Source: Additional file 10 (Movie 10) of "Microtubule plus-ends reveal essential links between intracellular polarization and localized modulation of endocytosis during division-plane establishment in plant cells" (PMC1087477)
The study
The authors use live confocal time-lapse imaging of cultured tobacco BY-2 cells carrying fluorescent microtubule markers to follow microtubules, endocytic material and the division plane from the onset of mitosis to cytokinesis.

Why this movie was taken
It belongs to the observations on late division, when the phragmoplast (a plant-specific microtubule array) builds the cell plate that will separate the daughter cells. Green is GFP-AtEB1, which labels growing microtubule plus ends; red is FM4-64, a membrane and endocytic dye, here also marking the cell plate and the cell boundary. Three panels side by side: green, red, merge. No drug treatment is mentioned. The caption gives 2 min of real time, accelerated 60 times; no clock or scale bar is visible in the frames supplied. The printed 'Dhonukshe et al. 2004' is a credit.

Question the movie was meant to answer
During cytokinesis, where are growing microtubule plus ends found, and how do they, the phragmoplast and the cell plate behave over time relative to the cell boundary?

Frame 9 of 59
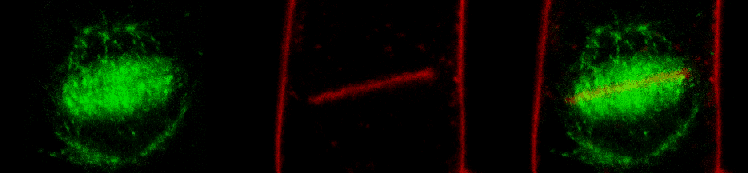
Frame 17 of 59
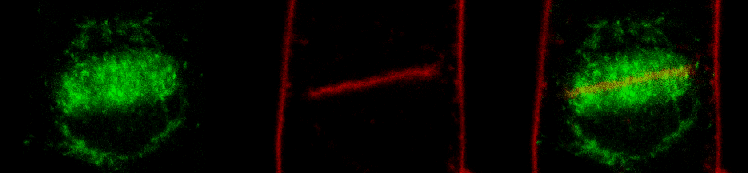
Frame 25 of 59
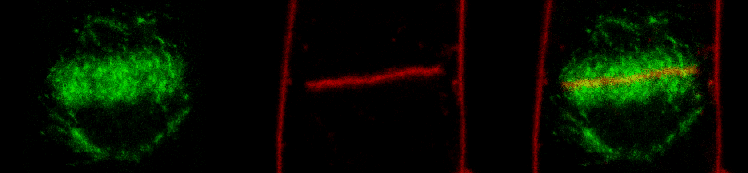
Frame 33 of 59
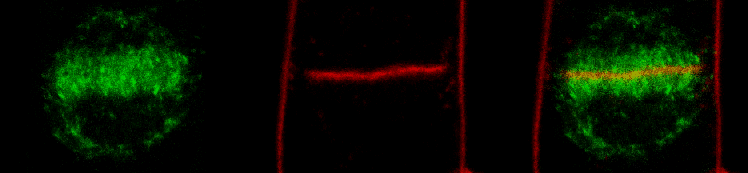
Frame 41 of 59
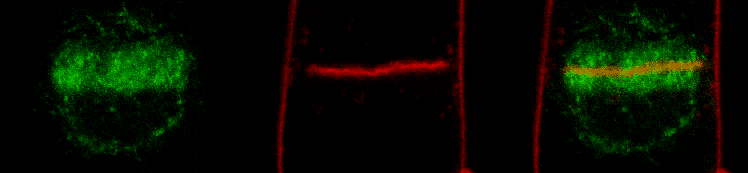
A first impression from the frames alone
An unattached plate corrects its tilt by swinging one edge and bending, not by rotating rigidly. Seen: the oblique plate becomes almost perpendicular to the side walls while both solid tips remain free. The end farther from its wall travels about three times as far along the cell axis as the other end, and the middle lags, so a straight plate becomes a shallow V while the walls stay still. Established: phragmoplasts can be guided to a cortical division site by microtubule or actin links. Inference: force on the late plate is unequal and probably acts strongest at one edge, and the plate is still flexible. The bend shows that more than whole-cell or stage rotation is involved.

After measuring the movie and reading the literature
Tilted cell plate corrects by bending, not rotating
In the one dividing tobacco cell filmed, the half-built, slanted new wall comes nearly level in about two minutes because its two outer parts swing by different amounts while a stretch near its middle keeps the old slant, so in this optical slice it ends up kinked rather than simply turned.

Limits first: this is one cell in one optical section. No 3D stack, second correcting cell or perturbation is available, so the cause could not be tested.

A BY-2 cell often starts its cell plate at a slant yet ends with a wall square to its sides. The source paper names this tilt correction and uses this cell as its example. The question is how the plate gets there.

The first reader's description holds. In about two minutes the left tip moves 35 px along the cell axis, the middle 16 and the right tip 12; slope goes from -12.6 to -2.2 degrees, slipping back about 2 degrees after levelling. Both tips are still 18 and 10 px from the walls. The wall junction stays put.

The shape needs refining. The left part turns about 22 degrees and the right about 8, but a stretch near the middle stays between -9 and -16 degrees in 39 of 40 images, with no trend. Dividing the plate by fraction of its growing length gives the same answer. Rigidly rotating early images by 10 degrees changes that middle slope by 10 degrees in 10 of 10, so rigid turning would have been seen. The plate ends as a kink rather than a V. It was already slightly bowed at the start.

The middle does not simply lag. EB1 outlines around the nuclei also shift the same way, probably 10-15 px, though my two estimates disagree on how upper and lower sides contribute. The phragmoplast turns with the plate. Unequal tip travel therefore partly reflects a shared shift, and it does not show that force is greatest at one edge. EB1 signal between tips and walls gives no clear pull direction. Edge-acting force through microtubules, as the authors propose, or actin and myosin VIII, as proposed later, is plausible but untested; displacement of nuclei or cytoplasm could also bend the plate.

The main technical rival is a curved plate moving through the section. Wall spacing falls 3%, which allows some focus change, but the plate lengthens 12% and its thickness stays constant. I think this less likely, not excluded.

Neither of two other movies opened offers a repeat. Curved plates and phragmoplasts do appear in other cells in Figs 5M and 6F, so plate curvature itself is ordinary. The kink is visible in Fig. 5O but is not mentioned in the passages or legend read. Nearest papers describe guided, skewed or wrinkled plates. What is left as new is a measured, non-rigid course of one reported tilt correction.

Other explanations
1. Rigid rotation of cell, stage or plate. Against: junction and walls steady; middle slope unchanged in 39 of 40 images where rigid turning would add about 10 deg. About 0.03.
2. A curved or tilted 3D plate moving through the focal plane, or turning about the cell's long axis. For: single section; wall spacing falls 3%; axial shift; the plate was slightly bowed at the start. Against: plate length grows 12%; apparent thickness constant at 7-8 px; plate and phragmoplast change smoothly together. Untested without a stack. About 0.17 as the main source of the shape change.
3. Nuclear or cytoplasmic displacement bending the plate, without edge pulling. For: nuclear outlines move the same way. Cannot be separated from pulling here. About 0.35 as main cause.
4. New edge growth in a corrected direction with the old plate unchanged. For: the middle keeps its slant. Against: length grows only about 15 px, yet parts present from frame 7 turn by up to about 20 deg. About 0.04.
5. Gain, bleaching or noise. Red peak doubles (95 to 181) and green fades, but ridge centroids do not depend on gain. About 0.01.

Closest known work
Nearest: PMC1087477 (opened), the source: same cell, tilt correction reported and attributed to EMTs; the kink is visible in Fig. 5O. Left as new: the description and measurement of how the shape changes, in 1 cell.
PMC4171706 Wu & Bezanilla 2014 (opened): myosin VIII and actin steer phragmoplasts in moss and, they argue, BY-2; it cites BY-2 actin-inhibitor work giving wrinkled, skewed plates. Same: guidance before attachment, and plates can be non-planar. Different: no shape tracking of an untreated plate during tilt correction in the passages read.
PMC4410512 review (opened): actin inhibitors give oblique plates; no bending during correction in passages read.
PMC2490694 (opened, keyword search): plate diameter under actin inhibition; no relevant passage on tilt or wrinkling.
PMC8825336 (opened): plate flattening at membrane scale.
PMC11234383 (opened): phragmoplast guidance in maize.
PMC10360171 (opened, keyword search): no match.
From memory, untested: Allium guard-mother-cell plates that reorient; plates that flatten after docking at the PPB site.

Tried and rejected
EB1 signal in four tip-to-wall quadrants as evidence of pull direction: no consistent pattern. Circle fit to the lower nuclear arc: unstable radius, 49-55 falling to 33 px. Nuclear shift by arc peak and by outer threshold disagree in the upper/lower split, so my earlier decomposition into +20 and -4 px relative to the nuclei is withdrawn. Upper-arc peak in the last block is a jump. Wall-brightness correlation for drift: ambiguous, replaced by the wall-junction flare. S9 midline first block unreliable (-13 deg); S11 single-blob orientations before frame 200 not meaningful.

